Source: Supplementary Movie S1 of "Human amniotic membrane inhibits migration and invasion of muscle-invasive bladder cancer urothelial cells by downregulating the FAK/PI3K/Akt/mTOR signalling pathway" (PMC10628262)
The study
The authors treat cultured urothelial cells (muscle-invasive cancer, non-invasive papilloma and normal) with preparations of human amniotic membrane (hAM), and test what these do to migration, invasion and signalling.

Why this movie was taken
It is the live-imaging experiment on the human muscle-invasive bladder cancer line T24. The cells stably express eGFP (green), which shows the cell bodies; the black area is the cell-free gap. Cells were grown to confluence around a culture insert, which was removed to make the gap. Three panels, left to right: hAM homogenate (whole homogenised membrane in medium), hAM extract (the supernatant after centrifuging the homogenate), and control (culture medium only). Confocal microscope, 20× objective, one image every 15 min for 22 h; the clock in each panel gives hours. Scale bar 20 µm. The "flixier" mark is a video-editor watermark.

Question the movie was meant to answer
How do the shape of the cells and their manner of moving into the gap compare between the two hAM preparations and control medium?

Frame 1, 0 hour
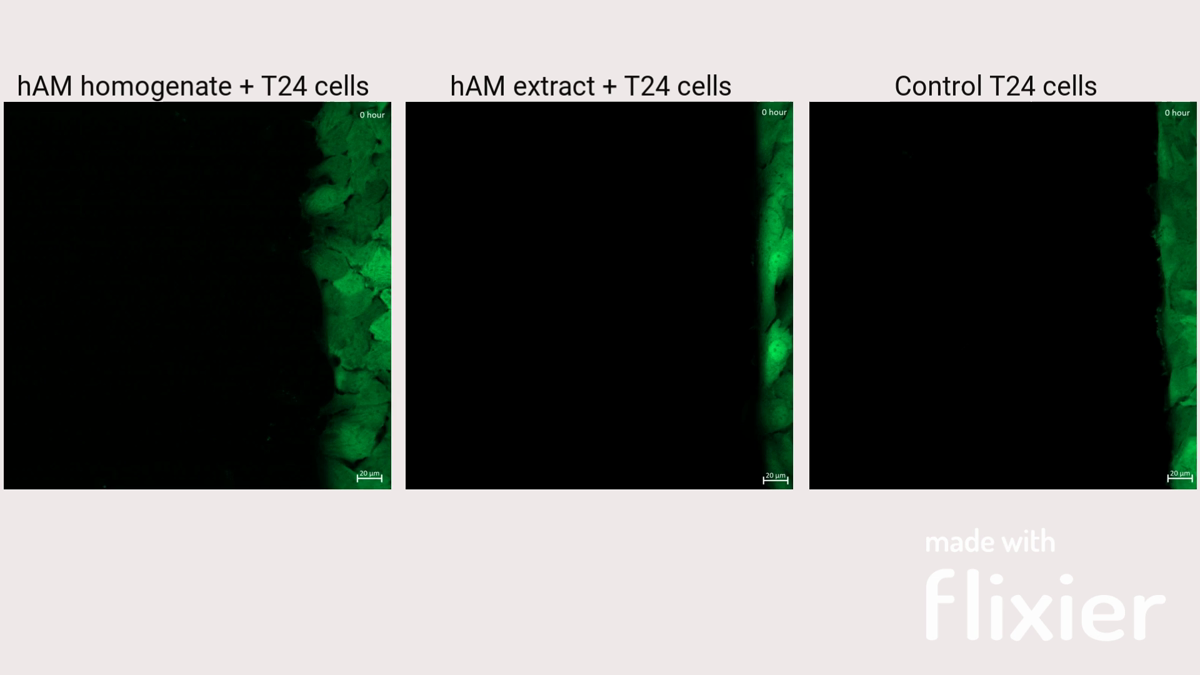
T24 cells come from a muscle-invasive bladder cancer and carry an activating HRAS mutation (PMC3215993). In other work they lack E-cadherin but keep N-cadherin at the membrane (PMC8197456), so they are largely mesenchymal yet still able to hold one another. When a barrier is lifted, cells at the new edge lose contact on one side. They normally polarise toward the space, with Rac- and Arp2/3-driven actin pushing out lamellipodia, integrin adhesions gripping the substrate and myosin II pulling up the rear. The experiment asks whether amniotic membrane, rich in matrix, protease inhibitors and growth factors, alters this programme, and whether its soluble fraction alone is enough.

At 0 hours all three populations are still confluent sheets beside an empty gap. Control cells carry only short, thin ruffles along a nearly straight front left by the insert, and some extract cells lie lengthwise along theirs. Their eGFP fills cytoplasm and nucleus, leaving nucleoli dark. Homogenate-treated cells are packed, polygonal to rounded, with a more uneven margin. More of their sheet lies in view, which probably reflects field placement, so advance must be judged from each panel's own starting edge. No treatment effect can be read yet.

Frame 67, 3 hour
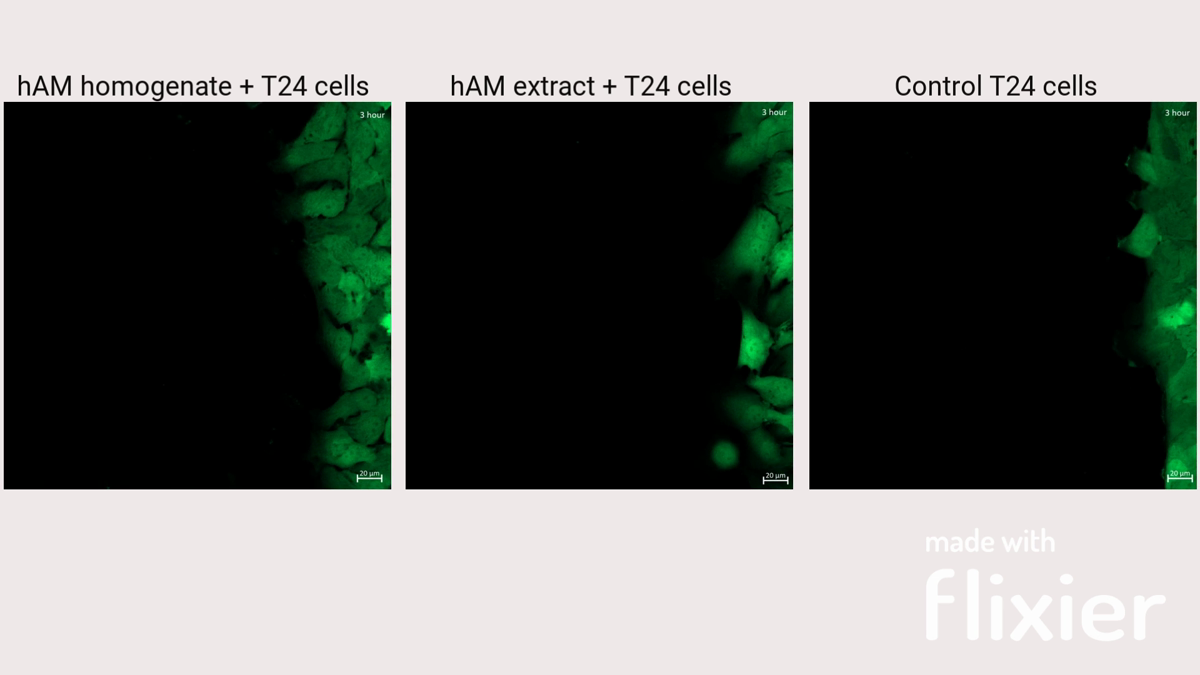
Edge cells have begun to leave their packed state and move into the gap, but as individuals rather than as a front. In control medium, one cell pushes out by about 1 hour. By 3 hours a few neighbours have joined it with broad, fan-like front ends, the furthest about 30-35 µm ahead of the starting edge, while the lower margin has hardly moved. This fits lamellipodial crawling by cells with weak junctions.

In extract, cells that lay along the edge turn or spread toward the gap, and their faint lamellae reach about as far as the control cells do. The process linking two of them thins and is gone by 3 hours, probably as adhesion gave way under actomyosin pull. A cell near the lower end moves out, then rounds up and looks separate; it could be entering mitosis or losing substrate grip.

Homogenate-treated cells stay compact. Only the upper group gains some ground, with clefts opening between cells, and the lower margin does not advance. Extract therefore does not visibly block early movement. Homogenate may slow it, but the difference is still small and uneven.

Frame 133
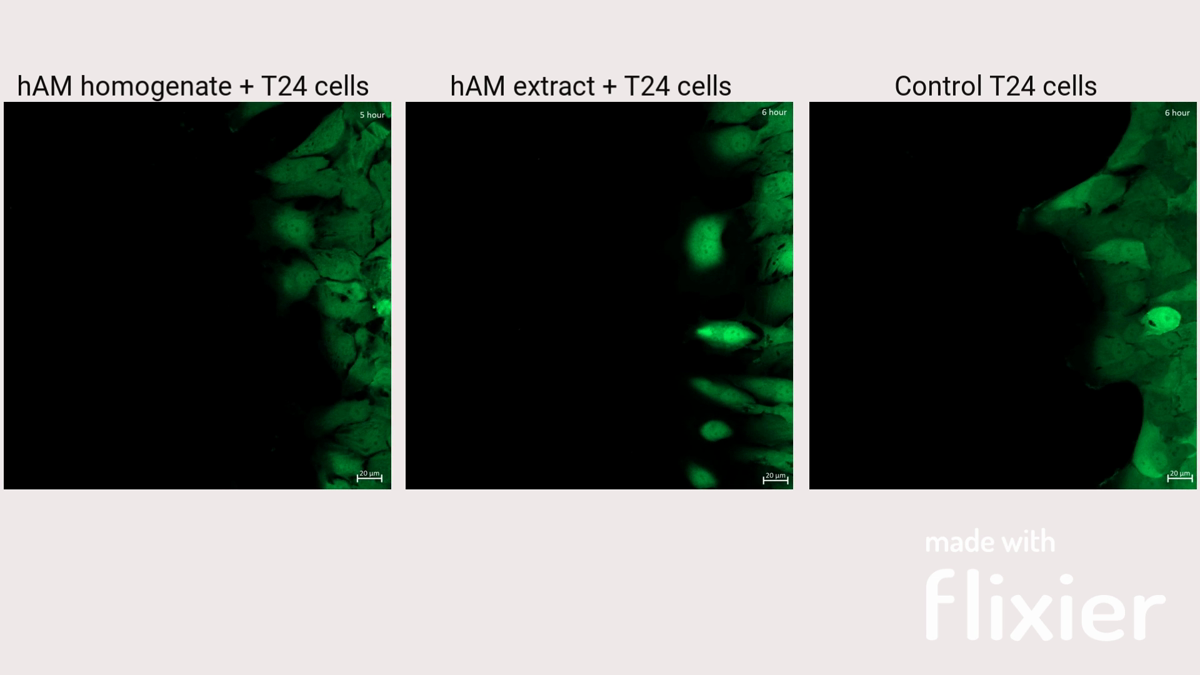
Control cells now advance as a connected group, so my earlier "individuals rather than a front" no longer fits them. The first cell to leave is overtaken: two neighbours above it, a dim one with a broad lamella and a bright, elongated one just behind, lead a tongue whose tip gains about 70 µm in under 3 hours, while the margin below gains about 25-35 µm. Smooth, inward-curving edges beside the tongue suggest tension, probably from contractile actin. Clefts tear open at its base by 5 hours and partly close, so followers stay attached despite T24's presumably weak junctions.

Extract cells also advance, about 25-40 µm, but their thick bodies pull apart. The bright cell lying along the edge turns toward the gap by 4 hours and narrows into a spindle by 6. Its upper neighbour thins its rear attachment and rounds its body within a broad, faint lamella that still reaches the cells behind, so contact is looser than in control but not lost. The rounded cell elongated again and moved on without visibly dividing, weakening the mitosis reading.

Homogenate cells, at the same elapsed time (their clock only rounds differently), gain about 15-20 µm in the upper half and nothing below. Strands span the widening clefts behind them, so contacts loosen without a clean release. A spindle-shaped cell crawls in from beyond the field.

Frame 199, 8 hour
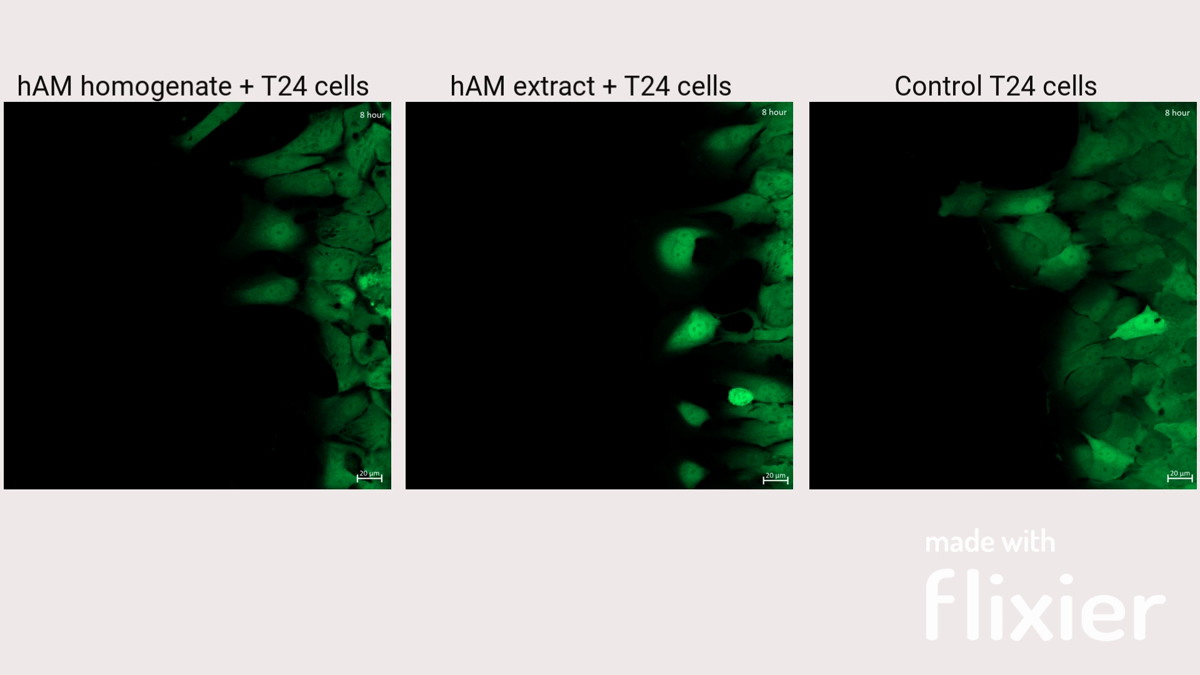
Control cells now move forward along the whole margin, so advance no longer depends on one tongue. The lower, inward-curving edge gains about 70 µm and straightens, probably as lamellipodia outpace the contractile edge. At the tip, the dim cell and the bright one behind it form a two-cell file that gains about 75 µm in 2.75 hours. Clefts behind this file suggest followers hold on loosely. Deeper in the sheet, a bright rounded cell spreads into an angular, protrusive shape, so motility extends behind the edge.

Extract cells gain only about 20 µm, their bodies still apart, though the foremost keeps a wide, faint lamella that touches its neighbours. The former spindle shortens as it moves, its thin rear tethers persisting. A lower spindle rounds and brightens, either entering mitosis or losing adhesion.

Homogenate cells remain mostly stationary below, but two upper cells inch out and the spindle that came from beyond the field moves about 50 µm, so cells in homogenate can still generate traction. Whether that spindle broke away from this sheet cannot be seen.

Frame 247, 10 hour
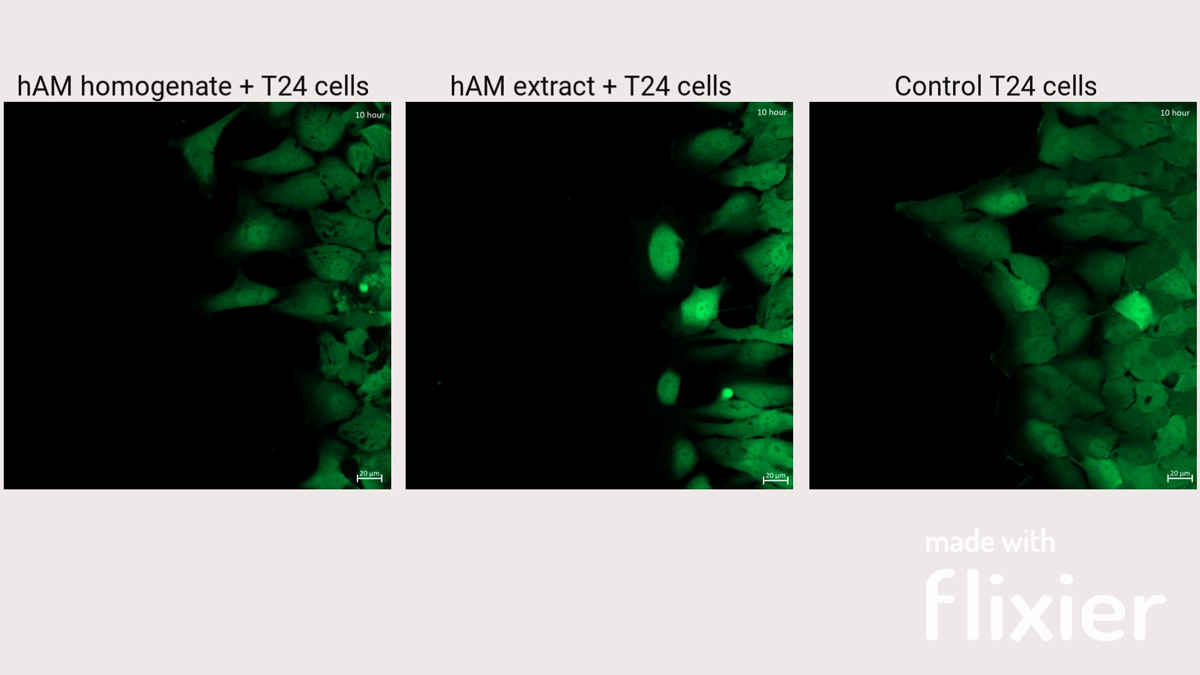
Control cells now turn the narrow tongue into a broad wedge as the followers catch up. The tip gains about 35 µm in 2 hours, about two-thirds of its previous pace, while the margin below gains a similar distance and fills the notch at the tongue's base. Clefts behind the leading file open into a hole and partly close again, so contacts seem weak but renewable, compatible with tension passing between crawling cells.

Extract cells still advance unevenly. The foremost frees its curved trailing edge and becomes an oval inside its lamella, its body gaining only about 10-15 µm; a lower cell gains about 15-20 µm, but the tethered one drifts back slightly. The bright rounded cell shrinks steadily to a small dense body without visible daughters, so death is now likelier than mitosis, though lifting out of the confocal plane could contribute.

In homogenate, one edge cell tapers and advances about 20-25 µm while its broader upper neighbour gains less, and one lower cell edges out. The spindle from above spreads into a triangle and reorients along the gap with little advance, suggesting its protrusions compete rather than sustain one front.

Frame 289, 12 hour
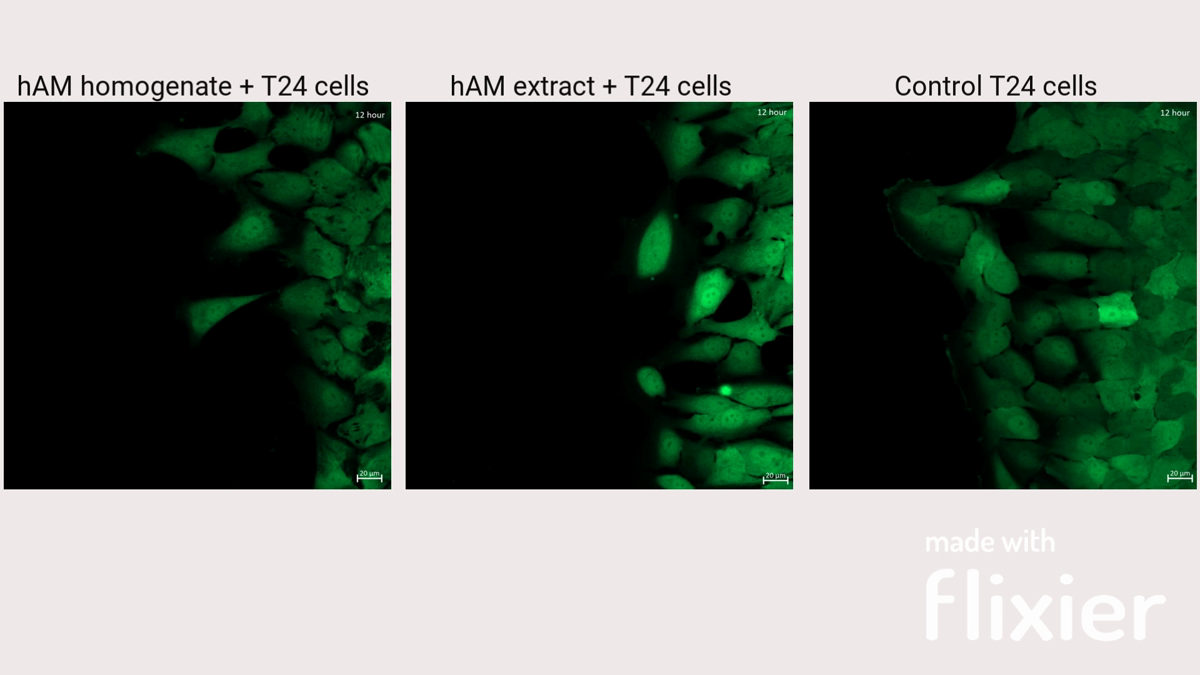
Control cells now level their front: the tip gains only about 10 µm, whereas the lower margin gains about 30 µm. The leading pair changes from a sharp point to a blunt front rimmed by a thin, irregular sheet late in the interval. Similar sheets along the lower edge suggest lamellipodia now pull across many cells, with neighbours probably restraining the tip. A hole behind the wedge shrinks without releasing it, again suggesting weak but renewable contacts. Deeper, one cell rounds up around a dark midline and flattens again within an hour, probably dividing, though daughters are not resolved.

Extract cells still lack a shared front. The foremost elongates along the gap with little advance, its lamella joining the cell above; an upper and a lower cell gain about 15-25 µm. The bright tethered cell loses its last thread by 12 hours yet gains nothing, so the tether was not what held it. The small dense body persists without daughters, still favouring death over mitosis.

In homogenate, the triangular cell from above resolves its competing protrusions into one, advances about 30 µm and meets a follower. A separate edge cell lower down moves its body forward, drawing out a long tail, so rear release probably lags. The margin below remains nearly still.

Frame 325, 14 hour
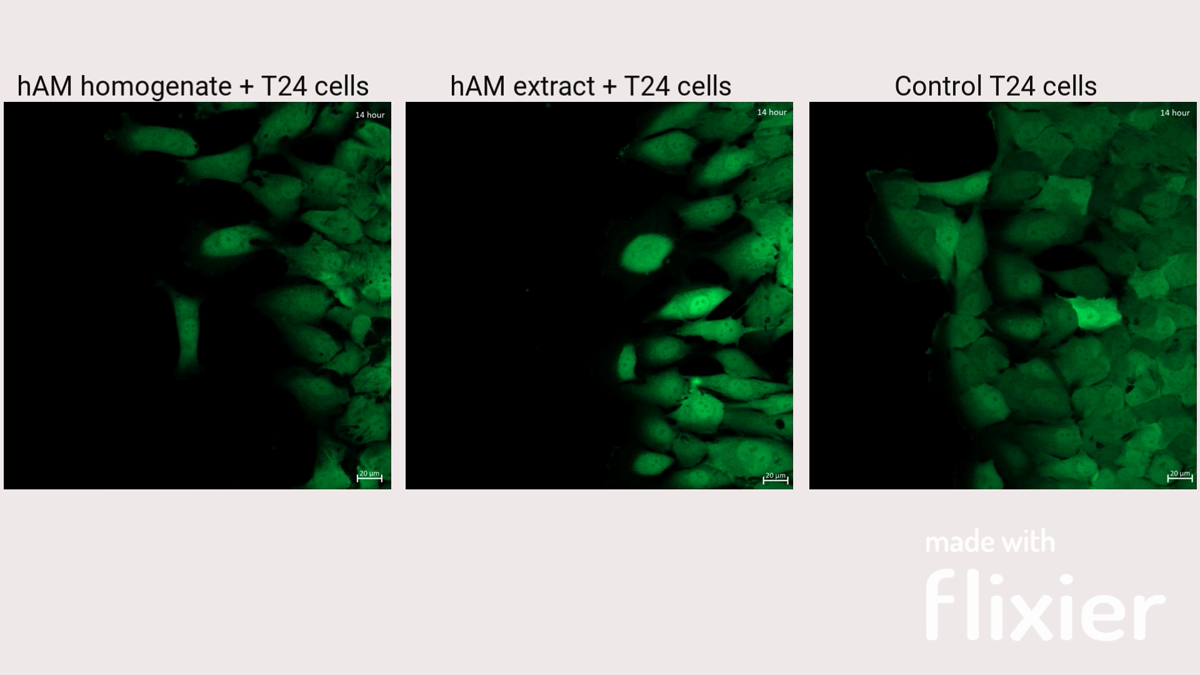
Control cells now spread forward as a linked sheet, with the tip and lower margin each gaining about 15 µm, so levelling has slowed. The wedge cells flatten into a broad fan with a thin, irregular rim. A follower stretches into a strap with a smooth, inward-curving edge, suggesting tension carried through persisting contacts. A cleft opens deeper in the sheet beside the bright, jagged cell, so those contacts still yield locally.

Extract cells become more spindle-shaped but stay only loosely linked. The formerly tethered bright cell elongates toward the gap, its front gaining about 20-25 µm, and an upper cell extends a pointed, ruffled process. The foremost body rounds into an oval with little advance, while its lamella stays widely spread, so loss of grip is not evident. The dense body shifts forward and dwindles against a neighbour that becomes bright and ruffled, still favouring death; engulfment is possible but not shown.

In homogenate, the lower tailed cell snaps its tail soon after 12 hours and becomes fully detached. It holds three protrusions, then narrows to two and turns lengthwise along the gap, so losing its anchor does not by itself send it forward. The upper cell, no longer triangular, crawls ahead about 25 µm with its follower close behind, and some cells below finally advance.

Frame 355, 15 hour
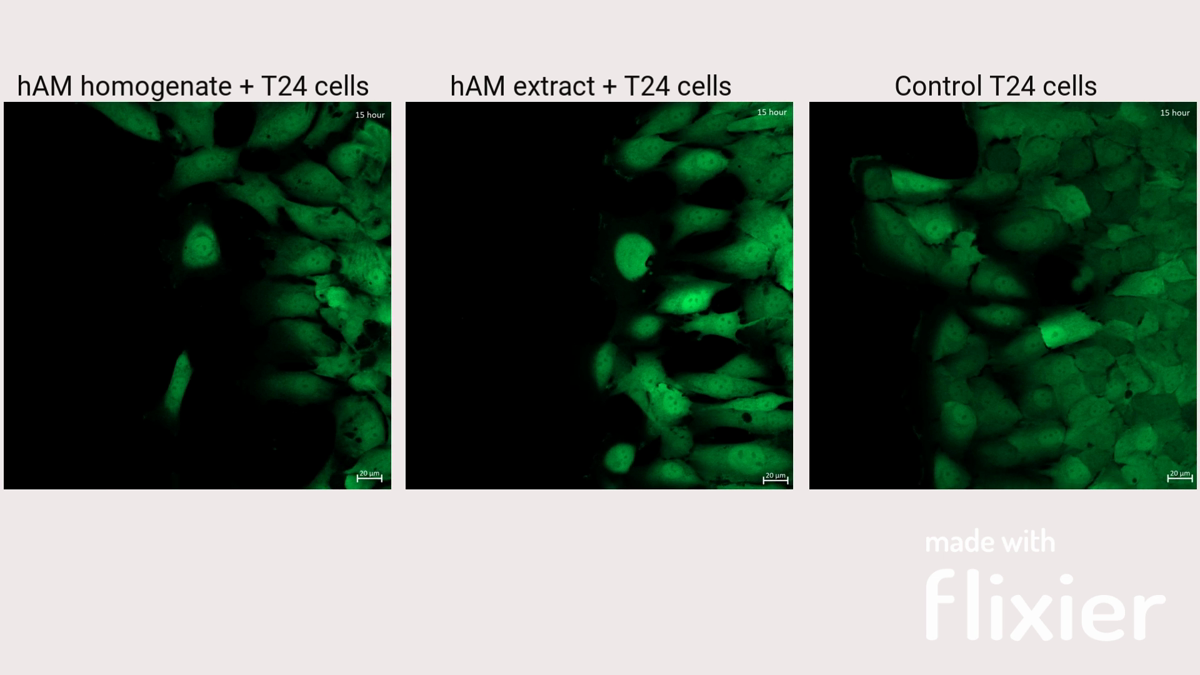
Control cells now divide while the sheet keeps spreading. Just behind the fan, a follower pulls in to a compact sphere by about 14 hours, pinches into two lobes a quarter of an hour later, and by 15 hours spreads again as two blebbing halves. A second cell beside the bright jagged cell rounds up and becomes two-lobed one step behind it. Rounding, cleavage and blebbing re-spreading in this order identify division rather than simple detachment, and rounding of the second cell enlarges the cleft there. The tip and lower margin still gain about 10-15 µm.

Extract cells leave larger holes behind them even as several pile together at the lower edge. The bright ruffled cell there moves forward, and the dense body against it can no longer be made out, so engulfment and loss from the plane both remain possible. The foremost oval gains about 10 µm, while the lowest edge cell moves about 25 µm into the gap.

Homogenate's detached cell draws out a thin rear, then retracts it, moving about 45 µm along the gap rather than across it. This shows traction and rear release working without direction toward the gap. The cell above loses its follower link and shortens, advancing about 20-25 µm; lower followers also taper forward.

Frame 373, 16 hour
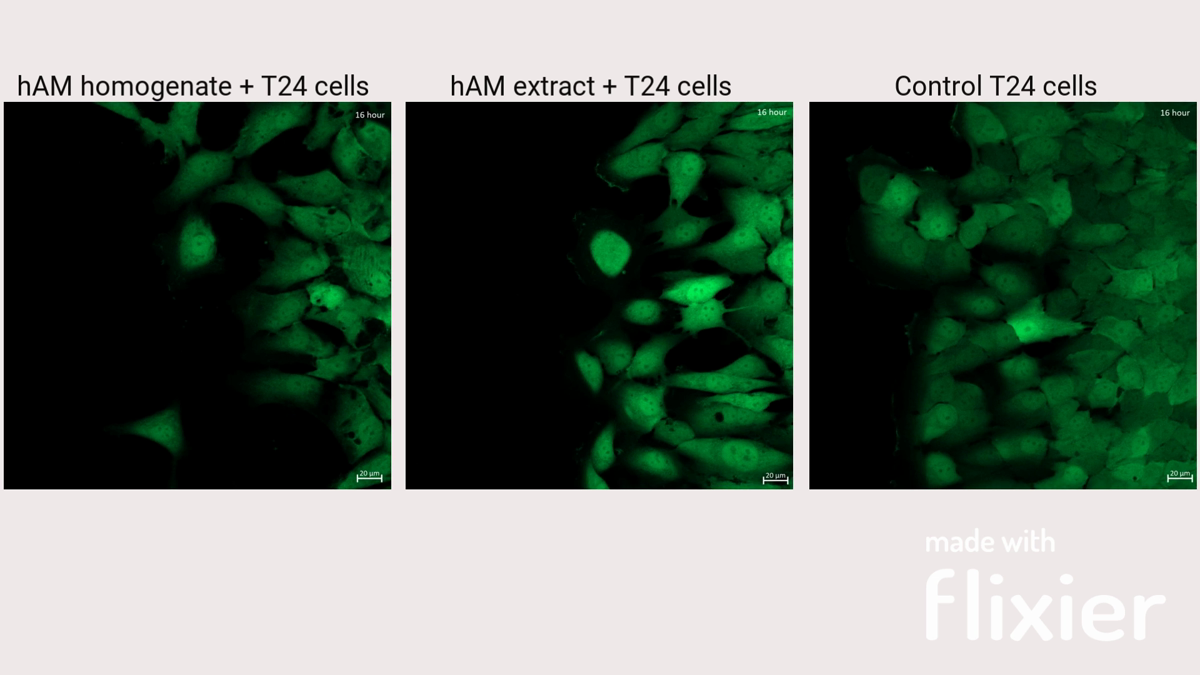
Control cells now consolidate the fan rather than extend it. The follower behind it is now two cells lying side by side, which completes that division within the moving sheet; the second dividing cell has flattened back among its neighbours, and the cleft there largely closes. The tip gains only a few micrometres, while the second cell of the leading file releases its long tail and pulls into a compact body against the leader. Along the lower margin, a thin lamella creeps out about 10 µm. The bright jagged cell moves about 25 µm forward with a pointed rear, so followers still supply movement.

In extract, the foremost body speeds up, advancing about 20 µm together with its broad, faint lamella, so its oval shape marks only the thick part of a well-spread cell. Two upper cells bridge by a thin process while lower overlapping cells pull apart, so contacts form and break without producing a shared front.

Homogenate's detached cell slides about 35 µm along the gap, becomes triangular and extends a thin process roughly 40 µm into it. Direction toward the gap was therefore not lost, although its body barely follows, probably because traction is poorly coordinated with protrusion.

